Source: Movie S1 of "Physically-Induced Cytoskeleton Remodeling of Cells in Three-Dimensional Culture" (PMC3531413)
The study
The authors grow chicken embryo fibroblasts for three days in ring-shaped type I collagen gels, stretch the rings with a motorised device over a confocal microscope, hold them at fixed length, and film how the actin cytoskeleton behaves.

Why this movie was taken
It follows one spindle-shaped cell in a gel given a rapid stretch along the vertical direction of the image and then held for 30 min. No drug is mentioned. About 5-10% of cells carry mCherry-LifeAct (red), which labels F-actin; unlabelled cells and the collagen are not visible. Single panel, 20X objective. Confocal stacks through the cell were taken every 5 min, the first after stretch at about 2 min; images were probably collapsed from these stacks. The movie has 8 frames. No clock or scale bar is printed. It is unsure which frame is the first after stretch (the first frame may be before it), and whether the local stretch was 5% or 10% (the related figure says 5%). The field may shift when the gel is stretched.

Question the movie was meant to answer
Does the actin organisation or shape of a spindle-shaped cell change after a sustained stretch, and if so how, where and when?

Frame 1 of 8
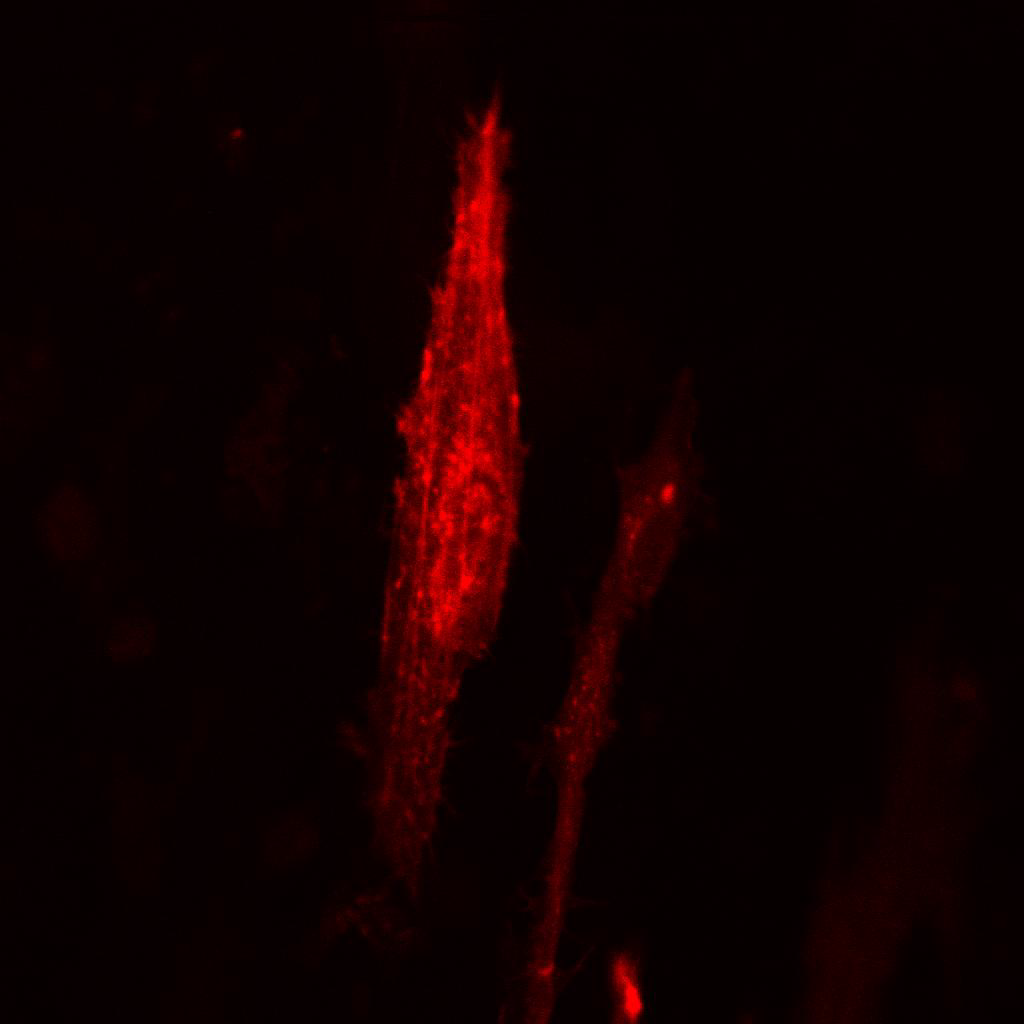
This fibroblast lives in collagen that it and its unlabelled neighbours have been pulling on for three days, and it carries its share of that tension through actin. In fibroblasts generally, myosin II pulls on bundled actin (stress fibres) anchored through integrin adhesions to collagen, so the cell and matrix hold each other under tension. A quick stretch held at fixed length suddenly loads those bundles and adhesions; the question is whether they bear it passively, reinforce, or break down and rebuild, and whether the cell's outline follows.

At this point the cell is polarised along the stretch axis. LifeAct shows fine, nearly parallel F-actin bundles running lengthwise through the body. The signal is brightest over the mid-body, as a hazy crowd of puncta that partly hides the bundles, stays strong into one taper and is several times weaker in the other. The puncta could be small adhesion-linked or endocytic actin patches, or bundles seen end-on in the collapsed stack; the weak taper may lie partly outside the imaged depth. Short spikes along the flanks and at the denser tip are probably filopodia or retraction fibres gripping collagen. The slimmer neighbour, slightly tilted from the axis, shows weaker signal, which may reflect lower LifeAct expression rather than less actin. The intact bundles suggest a tensed cell, but this frame alone cannot tell whether stretch has already occurred.

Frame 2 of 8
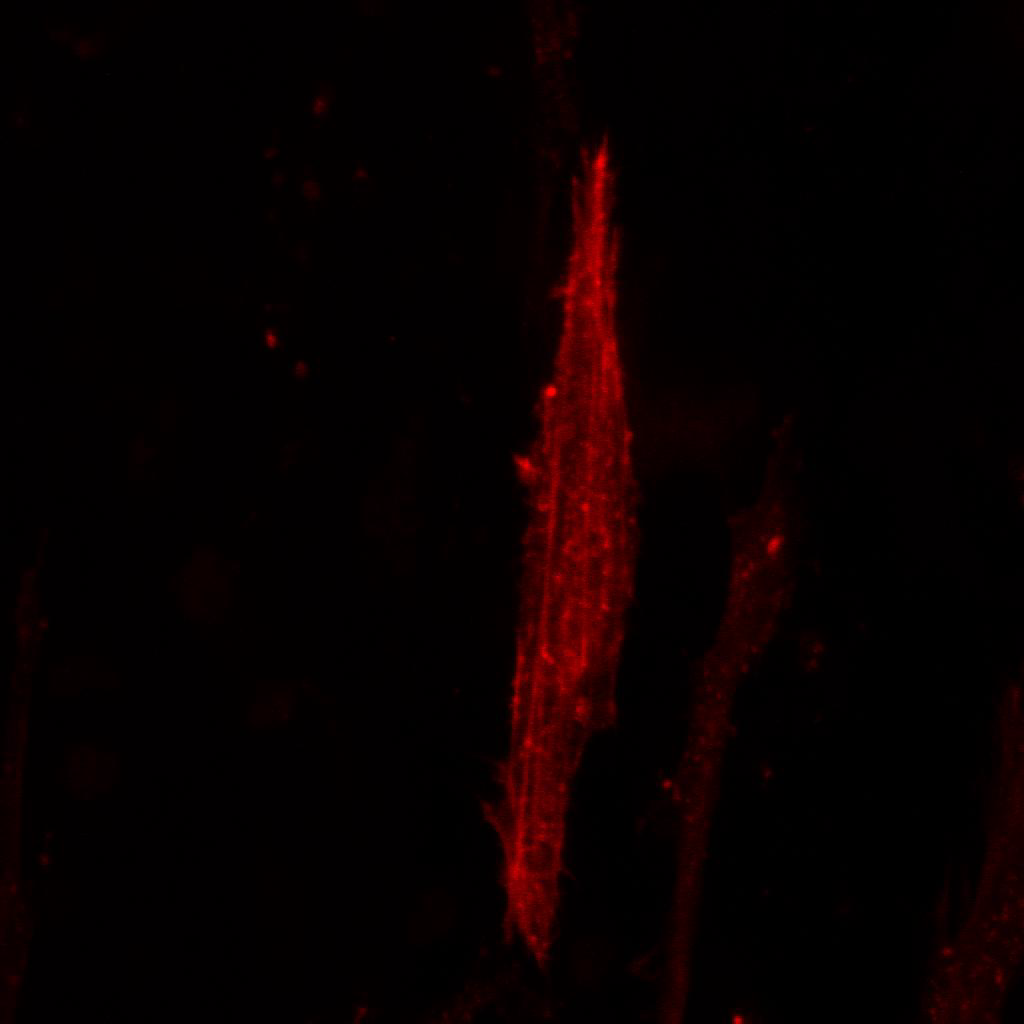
The stretch falls in this interval. Out-of-focus cells and debris around the fibroblast move apart by about 5% along the stretch axis, matching the nominal strain, so frame 1 is the pre-stretch state. The fibroblast deforms with its matrix: actin landmarks along its own body separate by roughly the same 5%, and its fainter tips by about 3-4%, while the body becomes marginally slimmer. The neighbour follows the same pattern. This fits cells pulled along with their collagen through adhesions that held, since neither tip has visibly retracted.

The lengthwise F-actin bundles survive: LifeAct shows them as long, straight lines through the body, clearer now because the punctate and hazy signal over the mid-body has faded. Load may be pulling slack bundles taut while weaker actin patches disassemble, but debris newly in view and a darker background indicate changed imaging depth or settings, which could also explain the dimming. The same caution revises my earlier note: the once-faint tip now shows dense actin, so that asymmetry may have been partly optical. Nothing yet demonstrates reinforcement or breakdown.

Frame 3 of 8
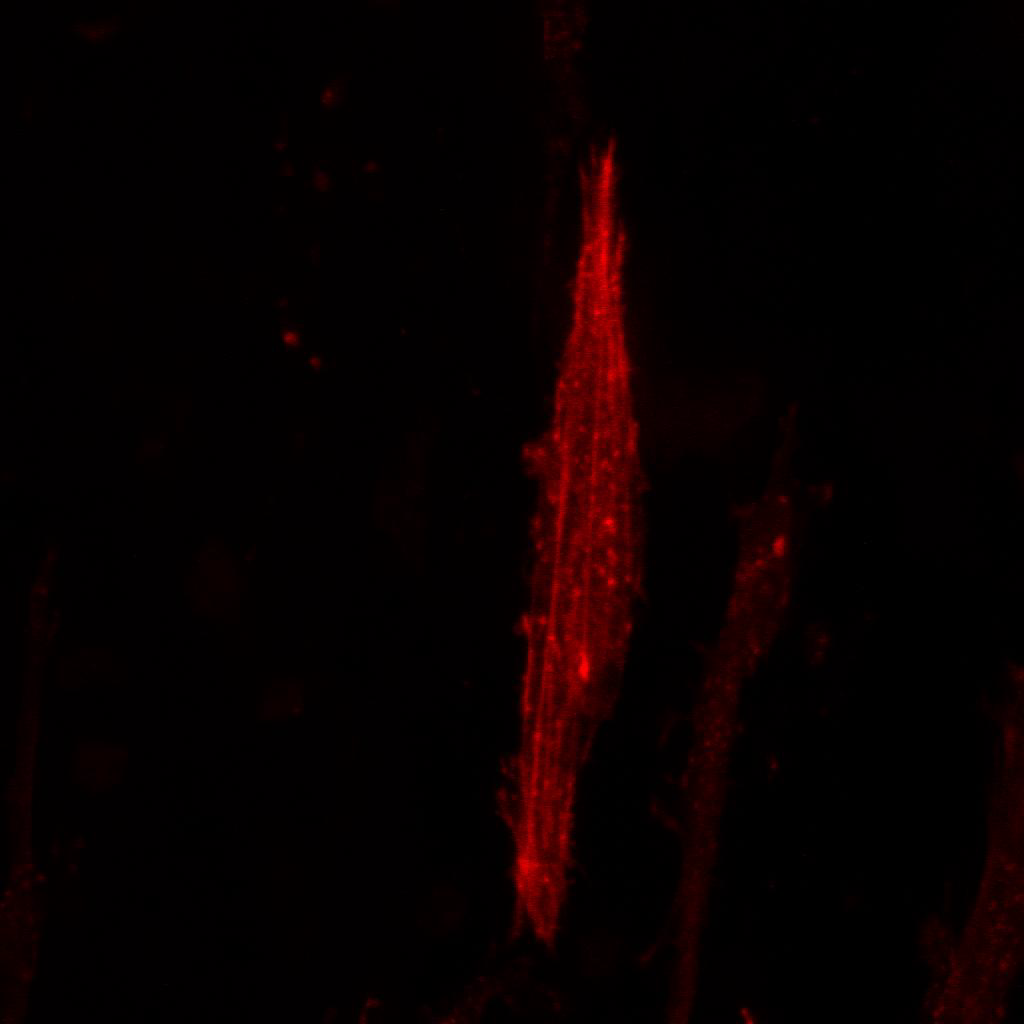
The fibroblast holds its main contractile framework through this interval while its surface actin turns over. The same long, parallel F-actin bundles still run from end to end, if anything more sharply resolved, especially toward the upper taper, so there is no sign of wholesale depolymerisation in the first minutes after the probable stretch.

The ends look slightly less extended: measured against the neighbouring cells and debris, both tips sit a little inward, and the cell is about 2% shorter. This could be myosin-driven recoil, with tip adhesions slipping or the collagen relaxing locally, but faint tips leaving focus could look the same.

Along the flank, a bright actin spot and a short spike have gone, a pointed protrusion has become a blunt cluster, and a small new one has appeared lower down. Discrete puncta are again plain over the mid-body, which weakens my earlier suggestion that load dissolved them. Turnover of peripheral actin is probably ordinary; without more pre-stretch frames, I cannot attribute it to stretch.

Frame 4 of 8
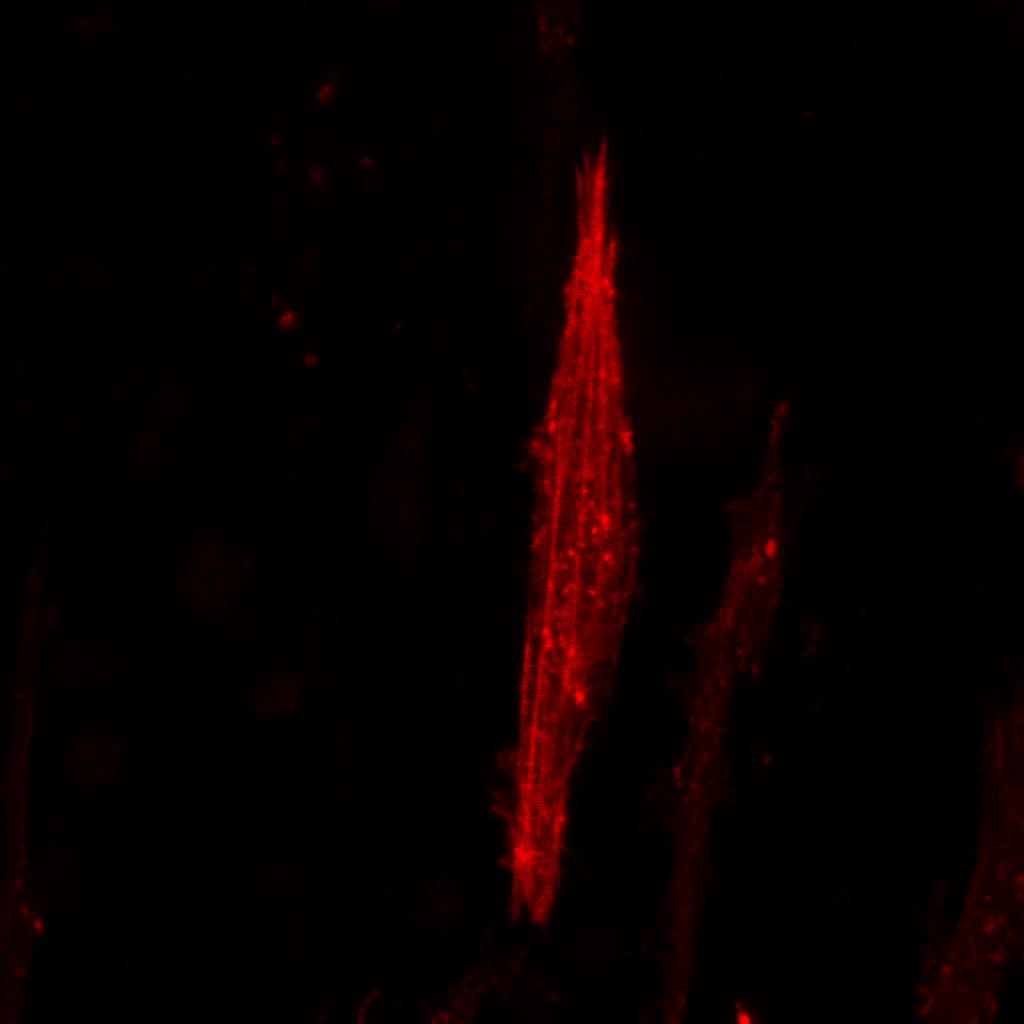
The fibroblast is shortening against its held matrix while its lengthwise bundles stay intact. Measured against the surrounding cells and debris, the lower tip has drawn in by nearly 2% of cell length and the upper tip by about 1%. Actin-rich features inside both tapers have moved inward with the tips while those in the mid-body stay put, which makes the recoil I suggested earlier more likely than tips fading from focus. The cell has now probably lost the length it gained in the stretch. Landmarks farther out keep their stretched spacing, so the gel as a whole has not recoiled; myosin pulling on bundles while tip adhesions slip, or collagen relaxing locally, could each shorten the cell, and the movie cannot separate them.

LifeAct brightens by roughly 10-20% along the whole cell, not only where bundles converge in the upper taper, and some out-of-focus cells nearby brighten about as much. This is therefore weak evidence for new F-actin assembly. Surface actin keeps turning over: the upper flank cluster has shrunk toward the body, a lower flank spot has gone, and a bright patch has appeared on the opposite edge. Mid-body puncta have rearranged among persisting bundles, so the patches are more labile than the bundles.

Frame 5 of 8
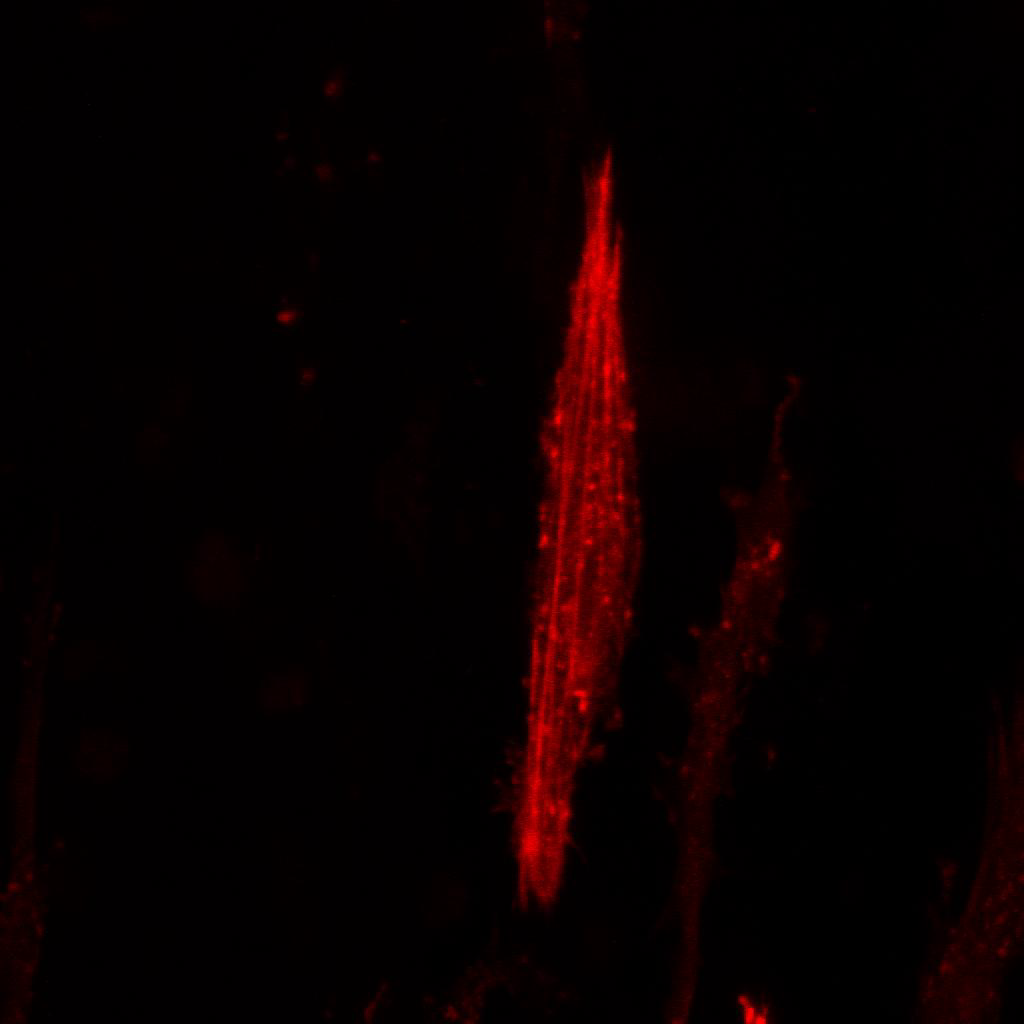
The fibroblast keeps shortening, and now from both ends: against the surrounding debris, each tip has drawn in by nearly 2% of cell length, so it is probably shorter than before the apparent stretch. This looks more like active retraction than a return to resting length, with myosin II probably pulling on bundles while tip adhesions slip or release. The neighbour's thin upper process reaches further out in the same interval, which argues against uniform collagen recoil, although focus could affect such a faint process.

The lengthwise bundles persist and look more continuous, and the splayed upper tip has narrowed to fewer spikes, as if its strands were gathering together. The body has not clearly widened. Mid-body puncta are sparser and rearranged, but they have faded and returned before, so I would not read this as conversion into bundles. Small actin-rich protrusions have appeared along the lower flank, perhaps ruffles or membrane gathered as the end withdraws.

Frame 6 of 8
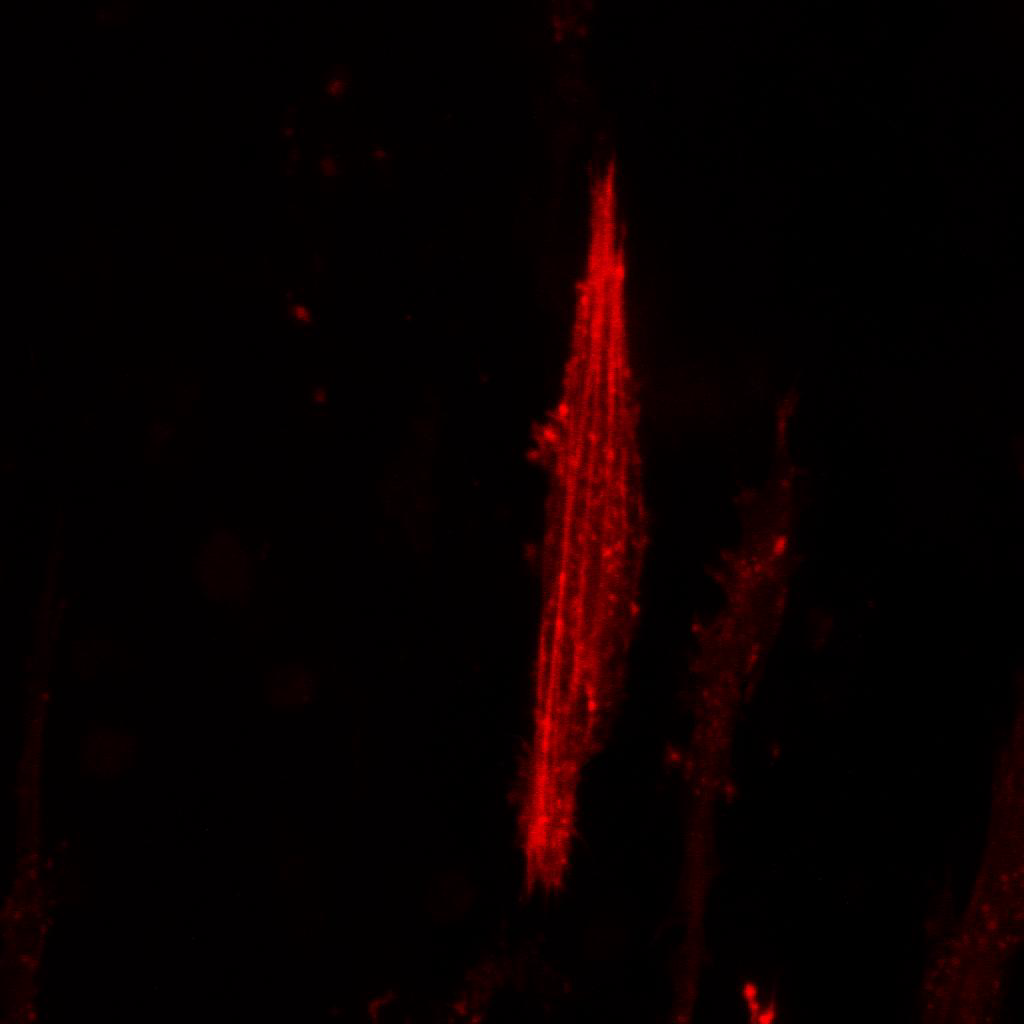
The fibroblast keeps retracting at a similar pace, pulling in both tips while its contractile framework stays intact. Corrected for drift, it loses about another 3% of its length, slightly more from the upper end, and is probably several percent shorter than before the apparent stretch. The lengthwise F-actin bundles still run through the body without buckling, so they are probably under tension and shortening or sliding as myosin pulls and tip adhesions slip. The body has not clearly widened.

Actin at the surface is remodelling locally. A lobed, actin-rich cluster now projects from the upper flank, where only small spots lay before, while the lower-flank protrusions have largely gone, so those were transient rather than a stable product of retraction. Mid-body puncta look sparser again.

The neighbour's thin upper process has pulled back while new spikes rise along its flank. Its earlier extension was therefore short-lived or partly a focus effect, and is weaker evidence against collagen recoil than I suggested.

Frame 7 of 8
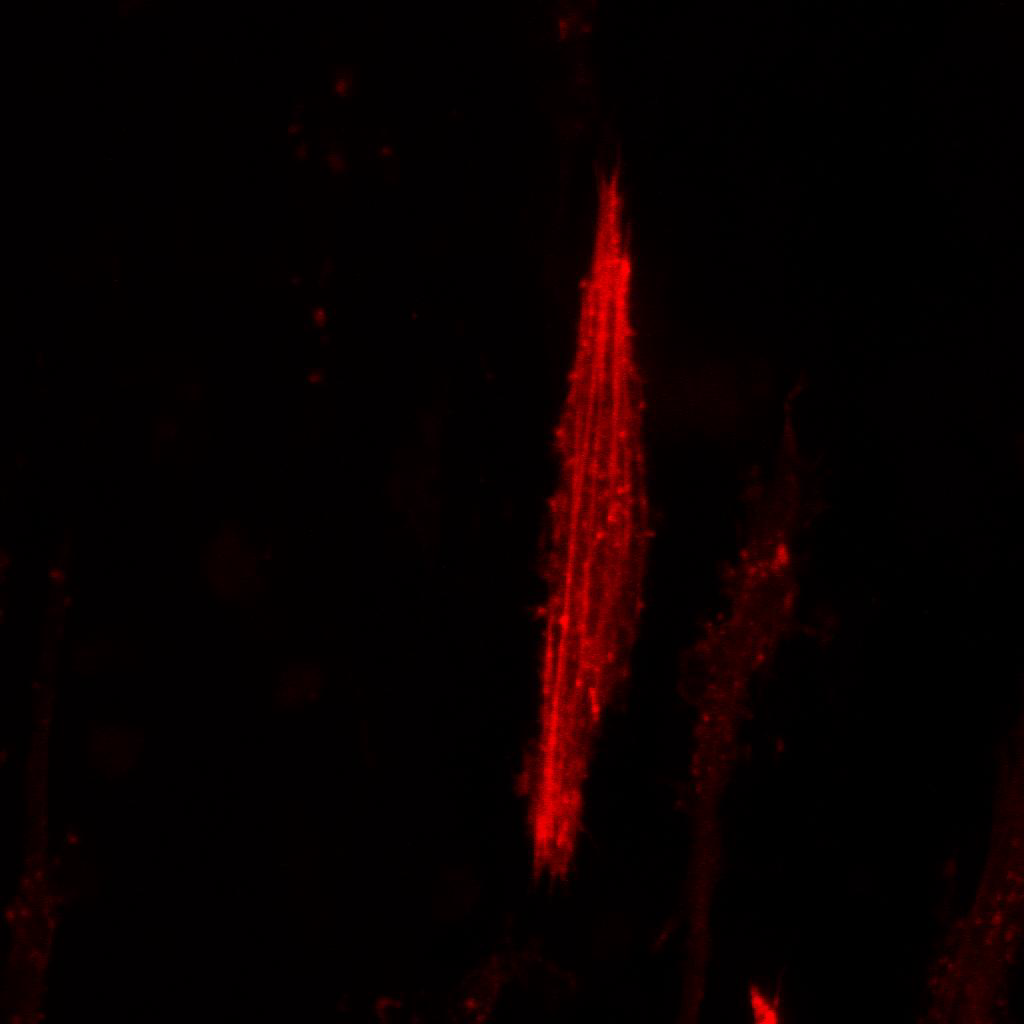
The fibroblast keeps drawing in both tips without losing its contractile framework. Corrected for drift, the densely actin-filled ends have each moved inward by about 2% of cell length, a pace similar to before. Faint spikes still extend beyond the upper tip, probably retraction fibres still attached to collagen as the cytoplasm withdraws. The bright shoulder just below that tip has barely moved, so the loss there seems confined to the terminal taper; release of tip adhesions is plausible, though focus could exaggerate it. The lengthwise F-actin bundles remain straight and continuous, and the body has not clearly widened.

The lobed upper-flank cluster has collapsed to small spots, so it was as transient as the earlier protrusions, while a short spike has appeared lower on that flank. Bright puncta are again plain over the mid-body, so their apparent thinning was not a lasting loss. The neighbour has also lost its lower-flank spikes while a faint bulge appears above them, so labile surface actin is not unique to this cell.

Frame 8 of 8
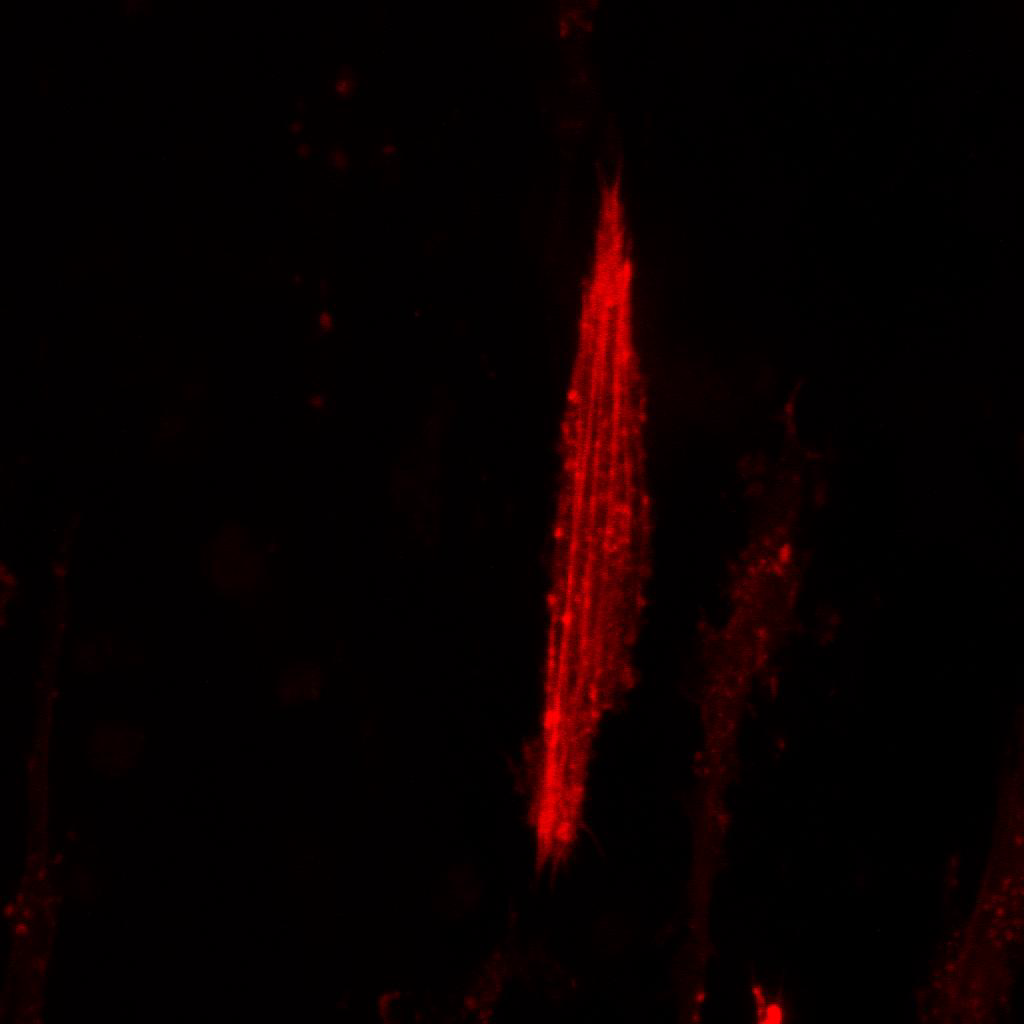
The fibroblast ends the hold still shortening, from both ends about equally. Measured against the surrounding landmarks, each tip draws in by roughly 1% of cell length, perhaps a little less than in the previous interval. Actin features inside both tapers move inward with the tips while those in the mid-body hardly move, so the shortening is concentrated toward the ends. Short, splayed spikes remain beyond both actin-dense ends, and a thin curved strand trails beside the lower one. These are probably retraction fibres, with adhesions letting go piecemeal as myosin pulls.

The lengthwise F-actin bundles remain straight, and LifeAct looks slightly denser where they merge in the lower taper. The cell's total signal has not risen, so this is more likely gathering of existing actin, or focus, than new assembly, and does not establish reinforcement. Surface actin again changes: the short flank spike is gone, and a faint bulge spreads near the lower end. The neighbour also exchanges a flank bulge for a small spike.

Overall, the outline changed more than the bundle layout: lengthening with the gel, then gradual retraction from both ends with bundles preserved. With only one pre-stretch frame of this cell, I cannot say stretch caused the retraction.

